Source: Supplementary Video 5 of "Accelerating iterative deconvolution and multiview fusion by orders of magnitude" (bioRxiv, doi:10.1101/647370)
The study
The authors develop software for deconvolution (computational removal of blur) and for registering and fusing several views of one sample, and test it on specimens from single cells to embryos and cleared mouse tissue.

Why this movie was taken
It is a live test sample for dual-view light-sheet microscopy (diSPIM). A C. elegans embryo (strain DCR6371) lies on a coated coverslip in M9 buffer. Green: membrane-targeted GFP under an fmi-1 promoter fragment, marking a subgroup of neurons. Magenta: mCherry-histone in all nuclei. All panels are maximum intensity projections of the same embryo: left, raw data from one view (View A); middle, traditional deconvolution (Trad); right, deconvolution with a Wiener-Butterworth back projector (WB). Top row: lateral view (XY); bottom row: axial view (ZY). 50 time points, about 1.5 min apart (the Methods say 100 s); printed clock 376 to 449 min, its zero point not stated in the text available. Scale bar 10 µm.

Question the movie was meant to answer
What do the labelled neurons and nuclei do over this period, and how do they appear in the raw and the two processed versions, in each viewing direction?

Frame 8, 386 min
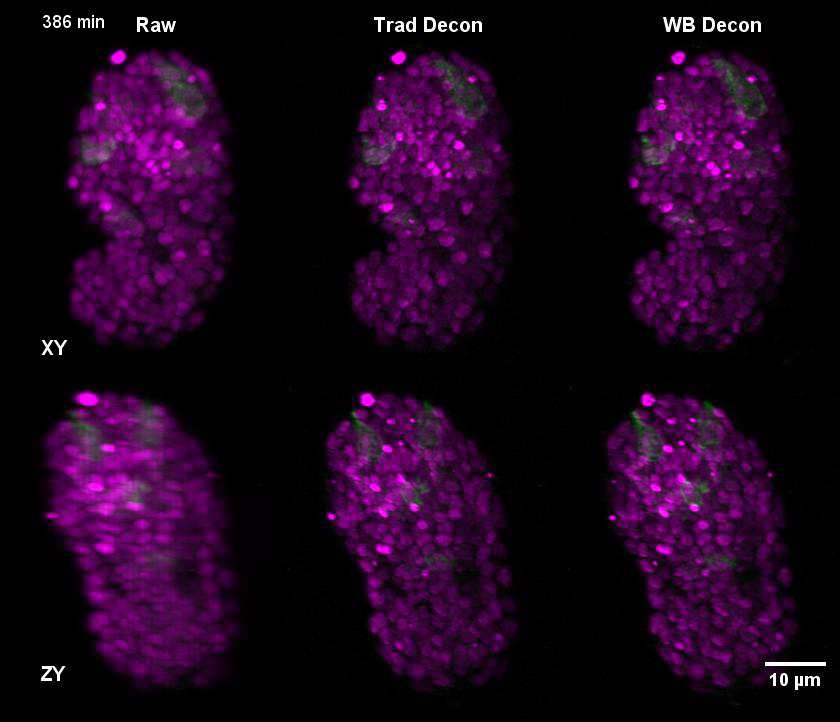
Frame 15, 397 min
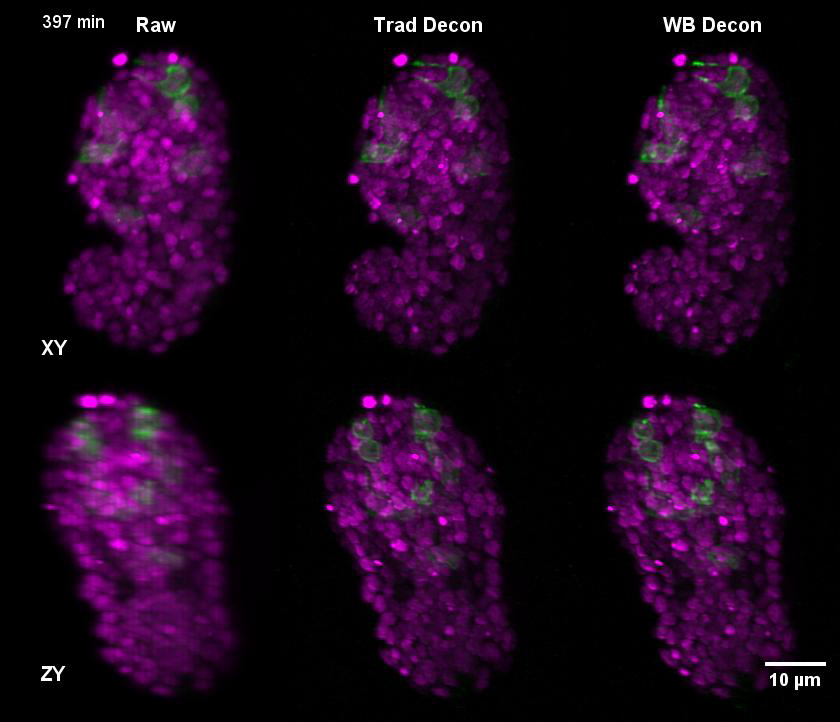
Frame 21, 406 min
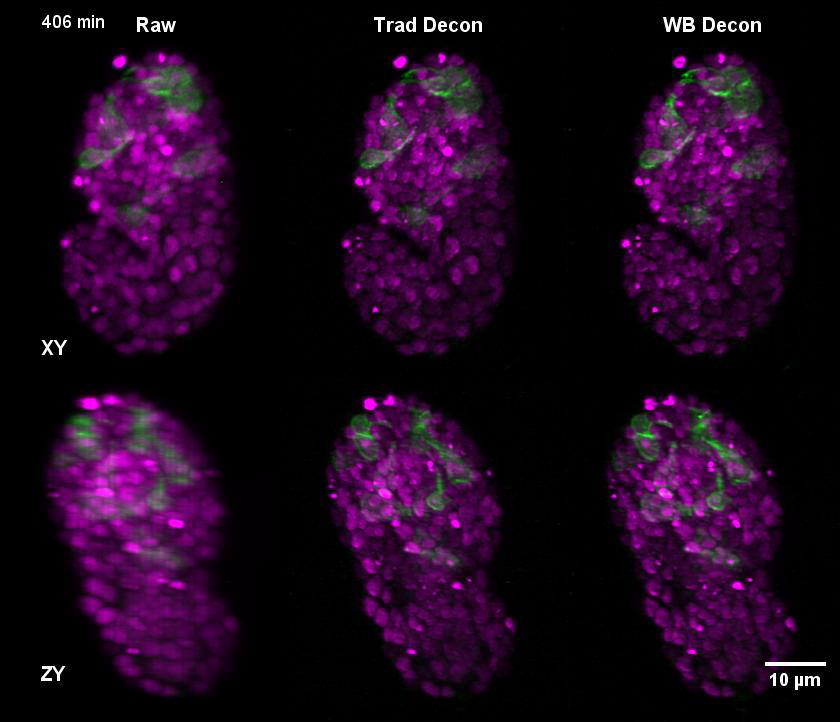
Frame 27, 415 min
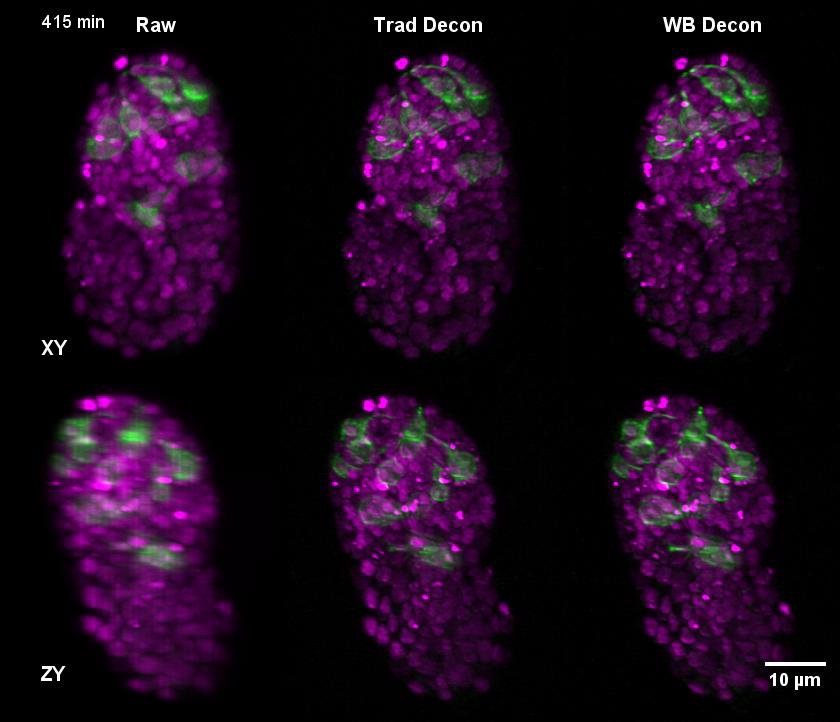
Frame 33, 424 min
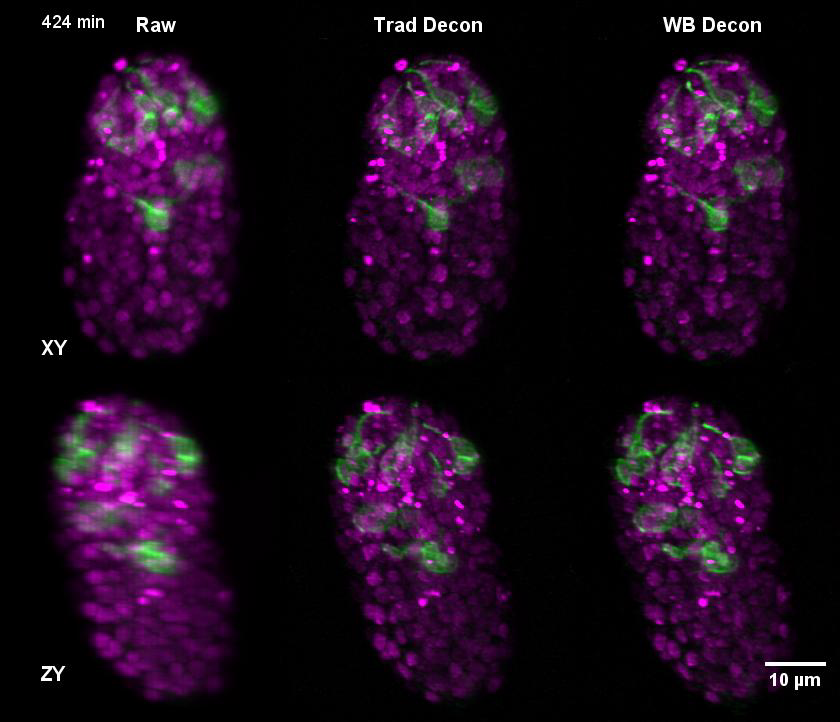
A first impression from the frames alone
Labelled precursors appear to stay tethered toward the nose while they round up and divide. Frames: the tapered head cell becomes a membrane-ringed sphere at 392-394 min with a thin GFP strand still running toward the nose, and two touching bodies replace it by 397 min. At 419-421 min a second round body at the end of a straight nose process becomes two bodies while that process stays visible. Knowledge: amphid dendrites in this species form by anchoring a tip near the nose while the soma moves away, usually described for postmitotic neurons. Inference: the anchor or polarity may be set up in the mother, so one daughter could inherit a ready-made process. A neighbouring neuron's strand passing over the dividing cell is the main alternative.

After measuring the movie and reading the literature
Worm neuron precursors round up while still tethered
In one worm embryo, two measured precursor cells rounded up and became two bodies while a thin process toward the nose stayed in view, afterwards on the body nearer the nose; the source paper already shows one of these divisions.

What could not be tested comes first. No chromosome figure is readable in these cells, no junction or tip marker was imaged, and only projections of one embryo are available. In cell B, the measured green at the stalk base falls to background in frames 29-30. Mitosis in cell A and inheritance of an anchor are therefore inference.

Sensory neurons in the worm head have dendrites reaching the nose. Usually the tip is thought to be fixed there while the cell body is left behind. The finding proposes that the tether already exists in the mother and survives its division.

Four round-then-double events were noticed, not in an exhaustive survey. Two were measured. Cell A is tapered toward the nose, becomes a sphere in frames 12-13 and two bodies by frame 14. Its aspect ratio falls from 1.82 to 1.20 and returns to about 2.0 in both deconvolutions. Its strand stays well above background along a least-cost path in frames 9-18 and has matching height in both views. A stricter straight-line control is mixed: at frame 13 one control direction, 31, exceeds the strand, 26. Cell B goes from 1.74 to 1.07 to 1.90, but at a higher threshold in one deconvolution it reaches only 1.31-1.37 near rounding. The rotating view in Supplementary Video 4, by eye the same embryo, shows B's process on the nose-side body of the pair at many angles. By eye, A' also rounds with a process in view; C rounds, but its process is unclear at that moment. So a process is in view at the roundest stage in 3 of 4, with continuity measured in 1 of 2.

The source paper holds the main point. It identifies OLQV progenitors, says their nose-directed extensions become dendrites and thin at the terminal division, and discusses inheritance of shape. Fig. 2d shows it with the process present from 405 to 445 min; its times match B. The 'amphid' label is not supported for that cell.

What is left is small. The paper compares the event to divisions without rounding, whereas the somas measured here do round while a stalk is in view, as Fig. 2d at 418 min also suggests. Cell A does this about 25 min earlier and is not mentioned. The nearest other papers opened, on amphid rosettes, organ tips and shape-preserving division, did not show this in the passages read; the search was limited and the published version unavailable.

The observation is confirmed for two cells in one embryo. The interpretation is partly supported, and most of it is in the source.

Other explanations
1. A neighbour's strand passes over the dividing cell (A 0.15, B 0.05). Against: matching y in XY and ZY for A; the rotating view for B. After frame 14, A's nose-side body overlaps A' in XY, so assignment there rests on ZY; a third cell hidden behind A is not excluded.
2. The two bodies were pre-existing neighbours (A 0.1, B under 0.05). Against: a single near-circular outline becomes two-lobed. The 17-21% increase in projected area fits division into side-by-side spheres but does not exclude an emerging neighbour. For B, the paper's lineaging decides.
3. The process detaches at rounding and is regrown (0.15). Against: it is in view in every frame for A and B. For: B's base falls to background in f29-30, and 1.5 min sampling could miss a break.
4. Deconvolution artefact (under 0.03). Against: both methods agree and raw XY shows A's shapes.

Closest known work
Nearest: the source preprint 10.1101/647370 (opened), same movie and, for B, the same event and the same idea of an inherited dendrite. Left as new: cell A, measured rounding in A and B, and by-eye A' and C. 
PMC6400498 (opened by passages): amphid dendrites extended from a rosette with tips attached to skin; returned passages had nothing on mitotic progenitors. 
PMC7900421 (opened by passages): placement of sensory organ tips, including OLQ, by towing or apical constriction; returned passages show no dividing progenitor keeping a process. 
PMC7619237 (opened by passages): isomorphic division keeps interphase shape in endothelial and similar cells; here the soma rounds and only the process remains. 
PMC7181193 and PMC8933001 (abstract openings only, not opened): junction processes inherited by larval seam-cell daughters; protrusions of fly sensory precursors. 
PMC7642198, tried as the published version, was not in the open collection. The authors' two citations for division without rounding were not identified or read.

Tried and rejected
Histone signal in A and B: too weak and overlapped to see metaphase or anaphase. Otsu shape measure: included the strand, repeated with it removed. Rotated-line control: fails from frame 14, and at frame 13 one control line exceeds the strand. Path minimum for B in f29-30: at background, so not used as proof; its tip box also sits in a crowded cluster. C as a clear tethered sphere: withdrawn, no clear strand at f27. 'Amphid' identity: not supported, the lineaged cell is OLQVR; A, A' and C are unidentified. Bilateral pairing of A with A', or B with C: not established. My earlier statement that total area stays nearly the same at doubling is withdrawn (+17% and +21%).

